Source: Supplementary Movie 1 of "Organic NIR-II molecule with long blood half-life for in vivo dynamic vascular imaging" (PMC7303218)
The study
The authors made a small organic dye, LZ-1105, that absorbs and emits beyond 1000 nm (second near-infrared window, NIR-II), and test it for filming blood vessels through the intact skin of living mice.

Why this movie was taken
It is one of four hindlimb movies that differ in how long the vessels were clipped (1, 4, 8 or 12 h); by file order this is the 1 h one. In a shaved, anaesthetised female ICR mouse, the femoral artery and vein of one hindlimb were closed with a haemostatic clip. LZ-1105 (5 mg/kg) was injected into a vein and the clip was then removed. Single panel: brightness is dye fluorescence (1064 nm excitation, light above 1400 nm collected), so it reports where dye-carrying blood is. Exposure 300 ms, 1.52 frames per second. The printed clock runs from 36.84 s to 142.11 s; its zero point is not stated. '×10' is probably playback speed. No scale bar; no vessels or clip position labelled.

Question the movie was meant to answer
After 1 h of clipping, does dye-carrying blood enter the limb once the clip is off, and if so where, when and how fast?

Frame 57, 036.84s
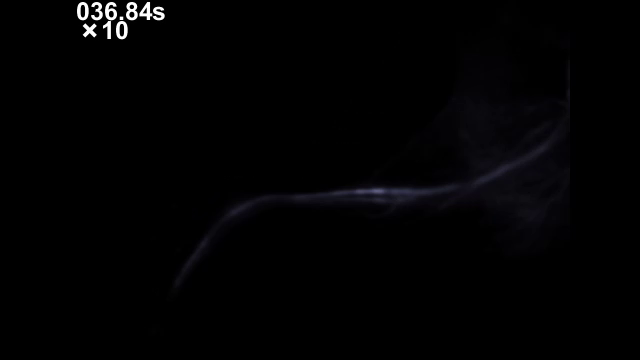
The mouse hindlimb is normally supplied by the femoral artery, which leaves the trunk at the groin, runs down the thigh and feeds branches toward the foot, while the femoral vein beside it carries blood back. Clipping both for an hour stops the main inflow and outflow, leaving only collateral routes. In other work, such ischaemia dilates the small arteries downstream, so release can bring a surge of flow, whereas longer ischaemia can swell endothelium and plug capillaries. LZ-1105 travels in the plasma, so its arrival tests whether the limb's route has reopened.

Over the 37 s up to this frame, dye-carrying blood enters the dark limb and fills its main route from the body outward. A narrow trunk, probably the femoral artery, shows from groin to mid-thigh by 5 to 6 s, reaches the knee by about 12 s and the lower leg by about 15 s; beyond that, only a trace appears at 31 to 35 s. The lag remains when each stretch is judged against its own later brightness (a quarter filled at 7 to 8 s in the thigh, 17 to 20 s in the lower leg), so it is not just faintness. Flank tissue glows from about 8 s, before the lower leg.

A continuous front along the main trunk favours direct reflow over scattered collateral entry, yet several seconds per limb segment is slow for an artery, so inflow is probably weak. The animal moves at 16 to 20 s and 35 to 37 s; clip release is not marked, but dye had passed the knee before either movement. Muscle and skin of the limb stay dark.

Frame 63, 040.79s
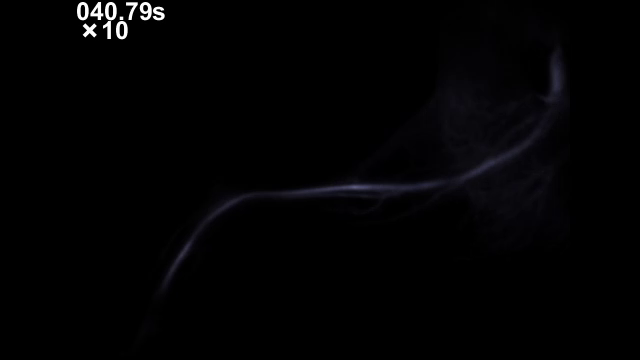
The limb's main route stays open and dye-carrying blood keeps entering it, with a very faint continuation now showing beyond the lower leg. The lower leg stretch seems to brighten within the first second, but it only returns to the brightness it had before the animal moved at 35 to 37 s, so that change is blur clearing, not a new arrival. Because this route filled earlier from the body outward, the slow gain that follows is more dye entering a connected vessel; artery and vein cannot yet be told apart.

The mid-limb bright spot dims after about 39 s but keeps its place relative to the branch beside it, which argues against a travelling bolus. A shallow stretch whose depth or tilt changed as the limb shifted is plausible, though dilution of locally held blood is possible.

At the trunk of the body, a wide vessel, perhaps iliac, comes into view because the animal shifts. The body-side continuation of the limb trunk was already carrying dye there before the movement, so this is not new filling. Muscle and skin remain dark, so capillary reperfusion is still unproven.

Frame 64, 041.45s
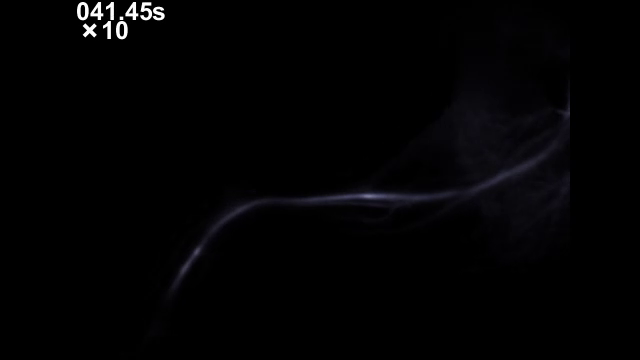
The limb's blood supply does not visibly change in this two-thirds of a second; the animal moves instead. The limb vessels and the fine network on the body side shift together, the body side slightly more than the lower leg, as a breath or a twitch under anaesthesia might produce. The wide vessel at the trunk of the body is carried almost out of view, which supports reading its earlier appearance as movement, so its loss does not mean it emptied.

The mid-limb bright spot regains intensity at the same place beside its branch. This favours a shallow or tilted stretch of vessel and weakens the idea that held-up blood there was being diluted. The lower leg vessel also brightens at a small spot, but with movement and earlier flicker this is not evidence of a new pulse of dye. Dye-carrying blood reaches no visibly further toward the foot, and the surrounding muscle and skin stay dark.

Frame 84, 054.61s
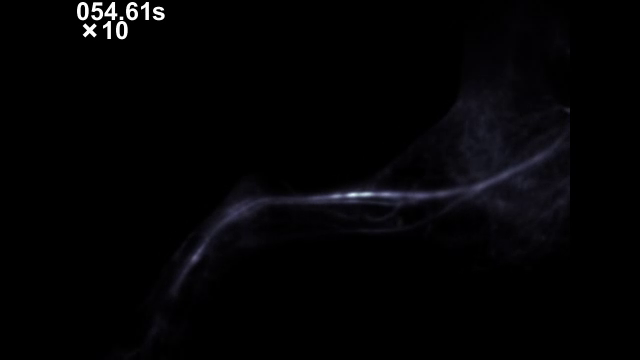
The limb moves from a filled main route to wider distribution: dye-carrying blood now occupies side branches, the ankle and foot region, and probably small vessels in the tissue. Most of the gain comes in one step between about 46 and 51 s, then nearly stops. The step starts at the same moment in the thigh, foot and body side, so a body-wide rise of dye in the plasma explains it better than a newly opened limb vessel. The looping thigh branch sharpens, and a second vessel leaving the main route near the groin becomes traceable toward the knee. It may be a collateral artery or a vein; gradual brightening does not reveal its flow direction. From about 53 s a short stub lights up between these two vessels.

Faint signal now outlines the knee and lower leg, while the fine network on the body side strengthens. This probably reflects dye reaching skin or muscle microvessels, and it means limb tissue is no longer uniformly dark, though scattered light from the trunk could contribute.

The bright mid-thigh stretch strengthens, lengthens toward the knee and becomes beaded, and it stays that way. More dye in a shallow vessel fits better than movement alone; the beads could reflect valves, uneven calibre or overlying tissue.

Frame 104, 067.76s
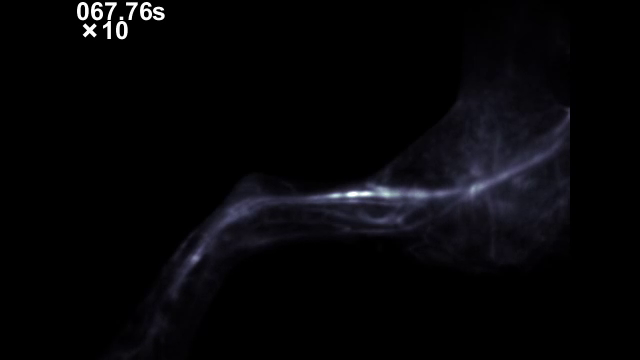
The limb enters a second, stronger stage of filling and begins to drain. Little changes until about 59 s; then the thigh, lower leg, foot and body side all start to brighten within about a second of one another, fastest at first. An onset shared with the flank points to a body-wide rise of dye in the plasma more than to a limb vessel opening.

A short vessel below the main trunk gives the first readable flow direction. Dye brightens its lower end, beside the looping branch, at about 59 to 60 s, reaches the trunk by 61 to 62 s, and by 63 s has largely cleared from the lower end. This pulse runs toward the larger vessel, as in a vein draining thigh muscle; slower refilling starts at the same end from about 65 s. The brief clearing may mean that blood without dye followed from another feeder.

Meanwhile a branch appears along the upper side of the bright mid-thigh stretch. From about 63 s a bright spot marks the groin junction, with a thin vessel crossing the body side below it, and by about 67 s a faint band begins beside the narrow trunk on its way into the body. These late joinings suggest tributaries returning dye.

The now broad glow, with the foot outlined, strengthens the case for microvascular perfusion; scatter or leaked dye may contribute.

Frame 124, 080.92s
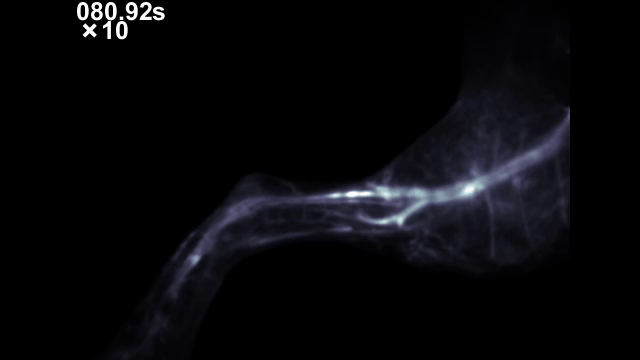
The limb now shows its probable venous return: dye that has crossed the tissue appears to be collecting in tributaries and emptying into the femoral vein. The looping thigh branch brightens from about 68 s, and the short vessel joining it to the main trunk refills into a broad limb by 72 to 74 s. The trunk broadens in two steps. From the groin spot into the body, a second band fills beside the narrow line by about 70 s; between the groin and the looping branch the trunk doubles in width only at about 72 to 78 s. The groin therefore probably receives dye first from nearer tributaries and then from the thigh. The early narrow lane hardly brightens meanwhile, so two vessels fit better than dilation, and that lane was probably the artery.

A vessel running along the lower thigh toward the knee also fills late, strengthening from about 66 s to the end, which suits a vein. The thin early vessel from near the groin loses contrast over the same period, but its own brightness does not fall, so it may be masked by brighter neighbours; arterial washout remains unproven. Winding fine vessels sharpen on the lower body side from about 76 s, probably late-filling skin veins. Lower leg and foot gain only about a fifth. Outflow as well as inflow now seems open.

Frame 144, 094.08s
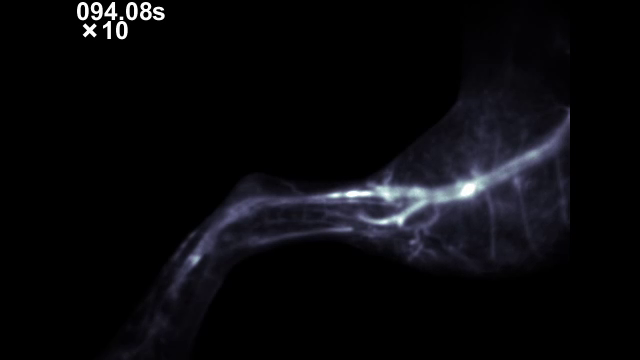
The limb and flank continue their late venous filling, now through a slower set of small tributaries. The winding fine vessels on the lower body side, already visible by about 76 s, fill into a clear branching cluster. A curved vessel then fills from the cluster toward the femoral trunk: its cluster end becomes visible at about 82 s, its middle at about 84 s and its trunk end at about 88 s, and by 94 s it is continuous. This order, with the trunk bright long before, suggests that it drains skin or fat into the femoral vein. In other work a superficial epigastric artery runs through this inguinal fat (PMC3875518), so its companion vein is a plausible candidate.

The groin spot reaches the top of the display range at about 88 s; after that only its area grows, so it can no longer report a rise. The trunk beside it and the thin vessels crossing the body side still gain. The knee-side vessel also keeps strengthening, by about a third. Lower leg and foot have nearly levelled off. Late gains concentrated in small side vessels fit tributaries that receive dye only after it has passed through slow tissue beds.

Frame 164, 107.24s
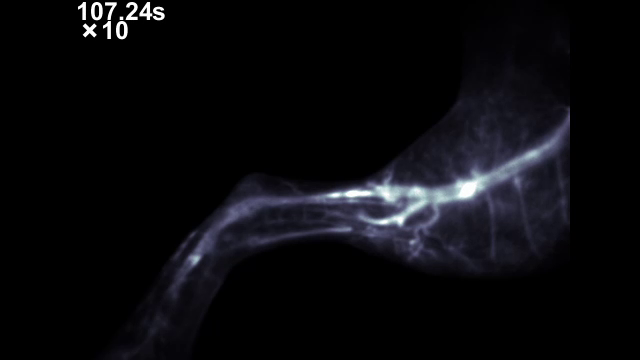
The limb's circulation is approaching a plateau: dye now seems increasingly mixed through the plasma, with small tributaries near the groin gaining most. The curved link between the flank cluster and the femoral trunk, already continuous, keeps brightening until about 105 s, and the cluster gains by about a third. Small vessels at the fold between thigh and flank, between the cluster and the groin-side end of the knee-side vessel, brighten by about a quarter. They fill later than the cluster and may be skin or fat veins joining the same slow outflow, though their flow direction is not resolved.

The groin spot looks larger, but it is at the top of the display range, so more dye at this confluence is likelier than a widening vein. The trunk toward the body still gains modestly. The lower leg and foot rise by less than a tenth and hold their pattern, with no new dark area or visible washout. Near-steady signal fits dye recirculating through a perfused limb, but slow or held-up blood would also stay bright, so a plateau alone cannot measure flow.

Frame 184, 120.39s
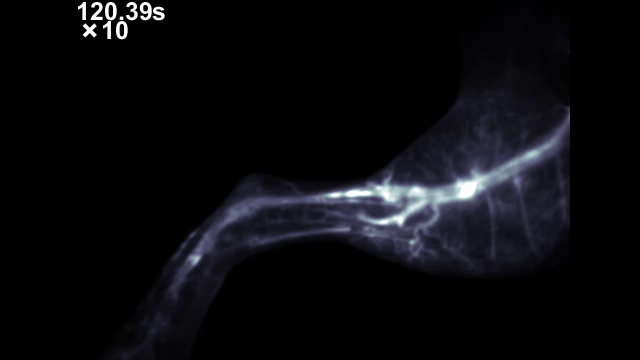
The limb and flank are close to a plateau: over these 13 s total signal rises by only about 4%, so dye entering and leaving the region is probably nearly balanced. What gain remains is again in small vessels. Those at the fold between thigh and flank, beside the end of the knee-side vessel, brighten by about a seventh and become sharper, while the flank cluster and the curved link gain less than a tenth. Slow tributaries catching up with a nearly mixed plasma fit this; no filled vessel empties. The groin spot is saturated and can no longer report a rise.

The holding signal fits LZ-1105 staying in the blood, where it is reported to circulate long and to bind fibrinogen (PMC8358314). Vessel edges in the thigh and flank stay crisp and the haze between them hardly grows. In other work, reperfusion can make ischaemic vessels leaky; nothing here shows that, although slow or deep leakage would be missed. The lower leg and foot gain only a few percent, so the earlier caution stands: a stable level shows that dye reached them, not how fast blood is now moving.

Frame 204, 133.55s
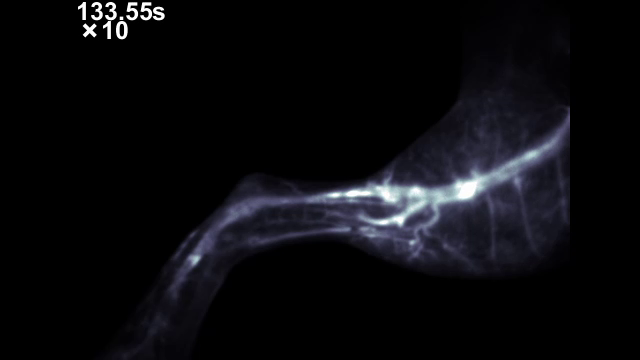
The limb and flank stay near their plateau, with the dye pool probably close to evenly mixed in the plasma; total signal rises by only about 3%. The places still changing are the slow tributaries near the groin. The curved link into the femoral trunk, the flank cluster and a thin slanting vessel beside it all strengthen slightly, by well under a tenth for the cluster and about a tenth for the link, and the small vessels at the fold between thigh and flank gain most, about a seventh. Source and outlet rising together fits a slow skin or fat territory that is still equilibrating; a slight change in depth or tilt could contribute, since the tissue settles very slightly over the same period.

The thigh, lower leg and foot neither brighten much nor clear, and no filled branch drops out, so nothing suggests that vessels are closing again within this window. Delayed plugging of capillaries too small to resolve would not be seen here.

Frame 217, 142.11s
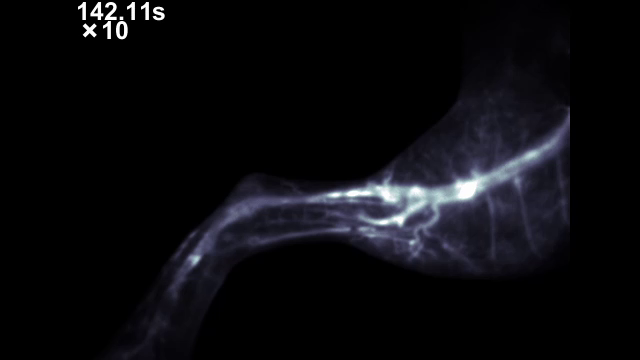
The limb and flank end the movie at their plateau: in these last 8.6 s no vessel newly fills, empties or drops out. The curved link into the femoral trunk now holds steady within flicker, so this slow tributary has probably caught up with its source.

For the movie's question, dye-carrying blood does enter the limb after 1 h of clipping. It reached mid-thigh by 5 to 6 s, the knee by about 12 s and the lower leg by about 15 s; side branches and foot filled mainly at 46 to 51 s, a thigh tributary carried a pulse into the main trunk at 59 to 62 s, the probable femoral vein broadened at 67 to 78 s, and the flank tributary was continuous by 94 s. This order fits inflow, passage through tissue and venous return, with no unfilled region large enough to see. The main route filled over about 10 s from groin to lower leg, but without a scale or a marked clip release this is not a flow speed. The steps at 46 and 59 s were shared with the flank, probably outside the clipped territory, so much of the later rise may reflect dye mixing through the whole body rather than the limb reopening.

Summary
The femoral artery feeds the hindlimb, capillaries pass blood through muscle and skin, and veins return it along the femoral vein. LZ-1105 travels in plasma, so its arrival shows which parts are connected. The limb is dark at 0 s. A narrow line, probably the artery, fills from the body outward: mid-thigh by 5 to 6 s, knee by about 12 s, lower leg by about 15 s, while limb tissue stays dark. Between 46 and 51 s dye reaches side branches, knee and foot, and from about 59 s the tissue brightens more broadly; both steps are shared with the flank. At 59 to 62 s a pulse of dye runs up a short thigh tributary into the main trunk, which shows drainage. A second band, probably the femoral vein, then fills beside the artery, first from groin to body (67 to 70 s), then between groin and the looping thigh branch (72 to 78 s). A flank cluster fills next, and a curved link carries dye from it toward the trunk from about 82 s, continuous by 94 s. The pattern then nearly holds to 142.11 s, apart from slow gains in small vessels near the groin, as expected if dye is nearly mixed through the plasma.

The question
The movie answers where and, against its own clock, when. After 1 h of clipping, dye-carrying blood enters along the main route and reaches the lower leg about 10 s after the groin; the foot is filled by 51 s and probable venous return is under way by about 70 s. The frames at 120.39 and 142.11 s show a widely filled limb with no large dark region. In the companion movies, dye fills the lower leg at roughly 60 to 130 s after 4 h, only at about 19 min after 8 h, and not at all in 26 min after 12 h, so entry here is comparatively prompt; these are single animals whose clocks may not start at the same event. How fast blood flows is not answered: clip release is not marked, there is no scale, and later brightening mixes local filling with whole-body dye mixing. There is no unclipped limb for comparison, and capillary blockage too fine to resolve would be missed.

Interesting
The trunk changes from a narrow line (54.61 s) to a broad one (80.92 s), with the vein starting to fill about 60 s after dye first enters. This could reflect slow passage through recovering tissue, or slow dye mixing. I am fairly confident of the artery-then-vein order, but not the cause. Filming the opposite, unclipped limb from injection onward would separate them.

The thin early vessel toward the knee loses contrast near the groin, while a knee-side stretch along its course strengthens strongly from about 66 s and stops short at the fold between thigh and flank. A late-filling vein lying along a small artery would explain this, and the fold vessels that fill last may carry its outflow; my confidence is low. Depth-resolved imaging or artery and vein staining would test it.

The flank cluster lights before its curved link, and the link fills from the cluster toward the femoral trunk over about 6 s, suggesting slow drainage from skin or fat that might also serve as a collateral when the femoral vein is closed. Drainage is fairly likely, the collateral role a guess. Laser speckle or Doppler imaging during clipping would show flow and direction.

